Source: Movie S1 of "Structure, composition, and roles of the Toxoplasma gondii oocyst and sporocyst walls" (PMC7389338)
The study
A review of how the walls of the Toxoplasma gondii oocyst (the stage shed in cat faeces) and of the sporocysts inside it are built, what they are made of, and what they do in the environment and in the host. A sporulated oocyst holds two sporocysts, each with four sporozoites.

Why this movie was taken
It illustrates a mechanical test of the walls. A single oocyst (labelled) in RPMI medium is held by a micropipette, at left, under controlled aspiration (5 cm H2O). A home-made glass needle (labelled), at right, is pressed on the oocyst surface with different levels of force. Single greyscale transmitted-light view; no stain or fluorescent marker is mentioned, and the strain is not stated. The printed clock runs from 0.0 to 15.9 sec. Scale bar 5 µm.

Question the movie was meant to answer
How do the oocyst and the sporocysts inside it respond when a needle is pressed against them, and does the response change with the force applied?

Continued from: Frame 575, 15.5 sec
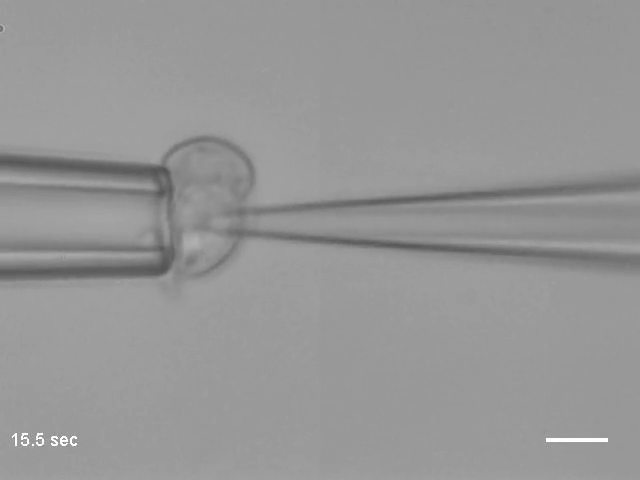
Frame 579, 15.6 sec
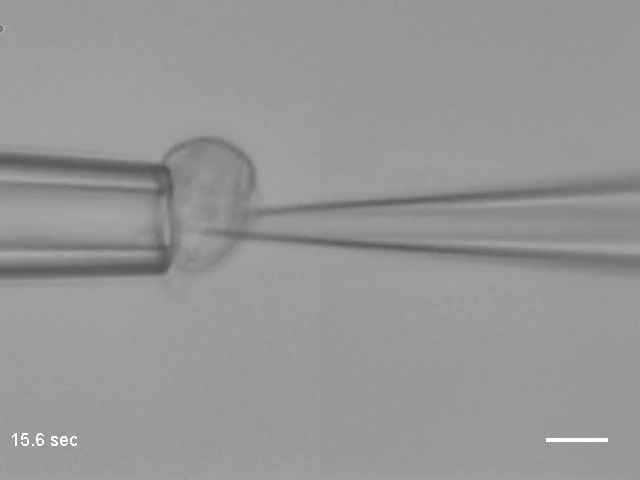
The oocyst loses internal contrast again in one abrupt step of about 0.05 s, and by its end the pipette has returned to its resting position and the needle has swung fully back. The sideways load that had bent both of them is therefore gone, although the needle has advanced by a further 0.4 µm or so. The oocyst no longer pushes back as an elastic shell would, which fits a wall that has torn or an oocyst that has slipped around the tip.

In the nearer lobe, the bright refractile contents and dark granule fade together, the wall becomes fainter, its free end retreats by about 0.3 µm, and the border between the sporocysts can no longer be traced. The pipette and the farther lobe's dome stay sharp, so the change is local. The nearer sporocyst may have tilted out of focus, or its contents may have mixed with fluid and lost their refractive contrast. A similar fading at 15.3 s partly reversed, so tilt remains a real alternative.

The cleft around the needle also looks shallower and the outline fuller, so the oocyst is probably rolling or relaxing around the tip. The smear at the pipette rim fades without new material appearing, and neither lobe has collapsed, so any leak remains small.

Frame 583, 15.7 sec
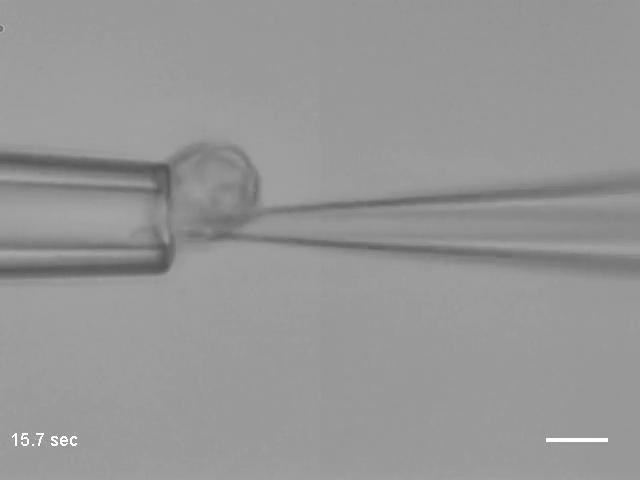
The oocyst abruptly gives way around the needle. In about 0.1 s the lobe holding the nearer sporocyst fades and its free end retreats by roughly 2 to 2.5 µm, while the needle advances by a further 0.5 to 0.7 µm until its sides can be followed almost to the pipette mouth. The needle now spans nearly the whole former thickness of the oocyst. What remains in view is a rounder body about 7 µm across, displaced to the farther lobe's side of the needle. A second curved contour appears inside its outer wall, probably a sporocyst wall or a crease of slack oocyst wall.

Two readings fit. The oocyst wall may have torn, letting the nearer lobe collapse, or the oocyst may have rolled off its long side so that this lobe is out of view. The loss of all sideways load just beforehand, and the needle's passage almost to the pipette, favour tearing. No cloud of contents appears and the remaining part stays domed, so rolling out of focus is not excluded.

The rounded contour just inside the pipette mouth has been there since the first touch, but it is now broader and reaches deeper, which could mean that wall or leaked material is being pushed or sucked into the mouth.

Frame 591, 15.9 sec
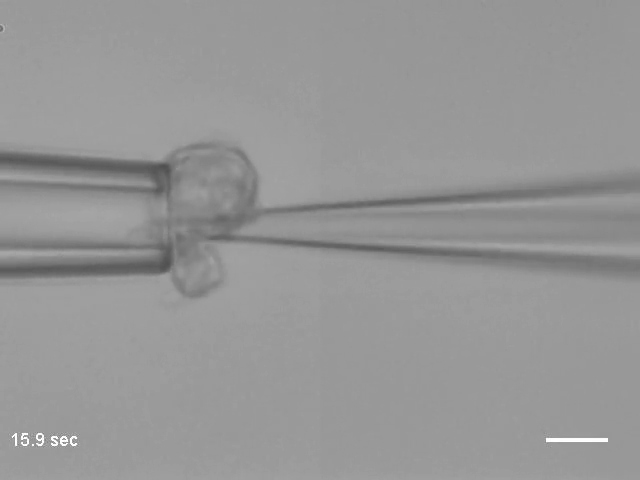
The oocyst wall has most likely ruptured, and one sporocyst, or part of its contents, has been forced out beside the pipette. The needle keeps advancing, by roughly another 0.7 µm, until its tip reaches the pipette mouth. At about 15.8 s a blurred body appears beside it within about 0.05 s. By 15.9 s that body has drawn back by about 1 µm, sharpened and settled at about 4 by 5 µm, with a narrow waist beside the needle. Its speed suggests that it was squeezed out by the needle, by released pressure or by elastic strain.

The body keeps a thin, continuous boundary and textured contents, so it did not burst into a cloud. If it is a sporocyst, its wall stayed flexible enough to squeeze through. It is small for a whole one, about 6 µm across before the push, so its own wall may have failed too, or part of it may still be trapped or out of focus.

The old lobe swinging back into view is an alternative, but the new body reaches roughly 2 µm farther out than that lobe did, which favours rupture over simple rolling. Shallow dents snapped back and left no lasting mark, whereas the deeper, continued push ended in probable failure. The needle never withdrew, so recovery from the deep push remains untested.

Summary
The *Toxoplasma* oocyst wall encloses two separately walled sporocysts, with fluid-filled space taking up part of its volume. A local push must therefore bend the outer wall before it loads the sporocysts. In this movie the oocyst rolled or slipped by about half a micron at the first touch (0.8 sec). In two later pushes its wall dented inward by about 1.4 µm (6.8–8.0 sec) and 1.5–1.7 µm (8.8–10.4 sec). Each dent outlasted the needle's withdrawal by a moment, then snapped back to a smooth curve within about 0.05 sec. In a third push the wall dented at the same place (from 11.9 sec), folded in until it met the sporocysts (12.8–13.8 sec), and the sporocyst nearer the pipette narrowed and became hollowed (14.1–14.5 sec). Pipette and needle were bent apart by up to about 0.5–0.6 µm each, most at 14.8 sec. From 15.2 sec that load fell away in steps while the needle went on advancing. A faint blob appeared at the pipette rim (15.3 sec), the nearer lobe collapsed (15.7 sec), and a small bounded body emerged beside the needle by 15.9 sec. The oocyst wall had probably ruptured, although folding or rolling could explain part of this final shape.

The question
The movie largely answers this. The response changes with how far the needle is pressed. The first touches (0.6–2.2 sec) roll the oocyst or leave it unchanged. Moderate pushes (6.8–10.4 sec) dent the outer wall, pressing in one corner of the farther sporocyst, and the dent springs back without a visible mark. The deep push (12.6–15.2 sec) folds the oocyst, displaces and probably squeezes the sporocysts, and ends in abrupt change and probable wall failure by 15.9 sec. So the outer wall behaves as a thin, flexible shell that buckles and recovers, then fails at large deformation. Force itself cannot be read from the frames, rotation confuses the deepest shapes, and the needle never withdraws from the last push. Stiffness, the failure threshold, recovery from deep indentation and whether a sporocyst wall also broke therefore remain unknown.

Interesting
1. Both released dents lingered for about 0.1–0.2 sec without the needle, then popped out in one step (8.0 and 10.4 sec). The inverted wall may be briefly stable, as in a thin shell, or slowed by viscosity or fluid flow. Confident of the snap, unsure of the cause of the delay. Test: vary depth and hold time, film faster, and compare the delays with and without sporocysts behind the dent.

2. Pipette and needle moved sideways in opposite directions and in step (13.8–15.6 sec), then relaxed while the needle went roughly 3 µm deeper (15.2–15.9 sec). The holding tools probably recorded the oocyst's resistance and its loss, so failure may have begun by 15.3 sec, before the visible collapse. Moderately sure, because the tools could also have been moved by hand. Test: calibrate the needle's bending stiffness and label the walls.

3. A rounded contour about 1 µm across appeared inside the pipette mouth in the same instant as the first slip (0.8 sec) and stayed, broadening at the end. It may be a bulge of wall seated in the mouth, or debris. Low confidence. In other work oocysts held at more than 5 cm H2O did not visibly deform (PMC5027544). Test: label the outer wall and step the aspiration pressure without a needle.

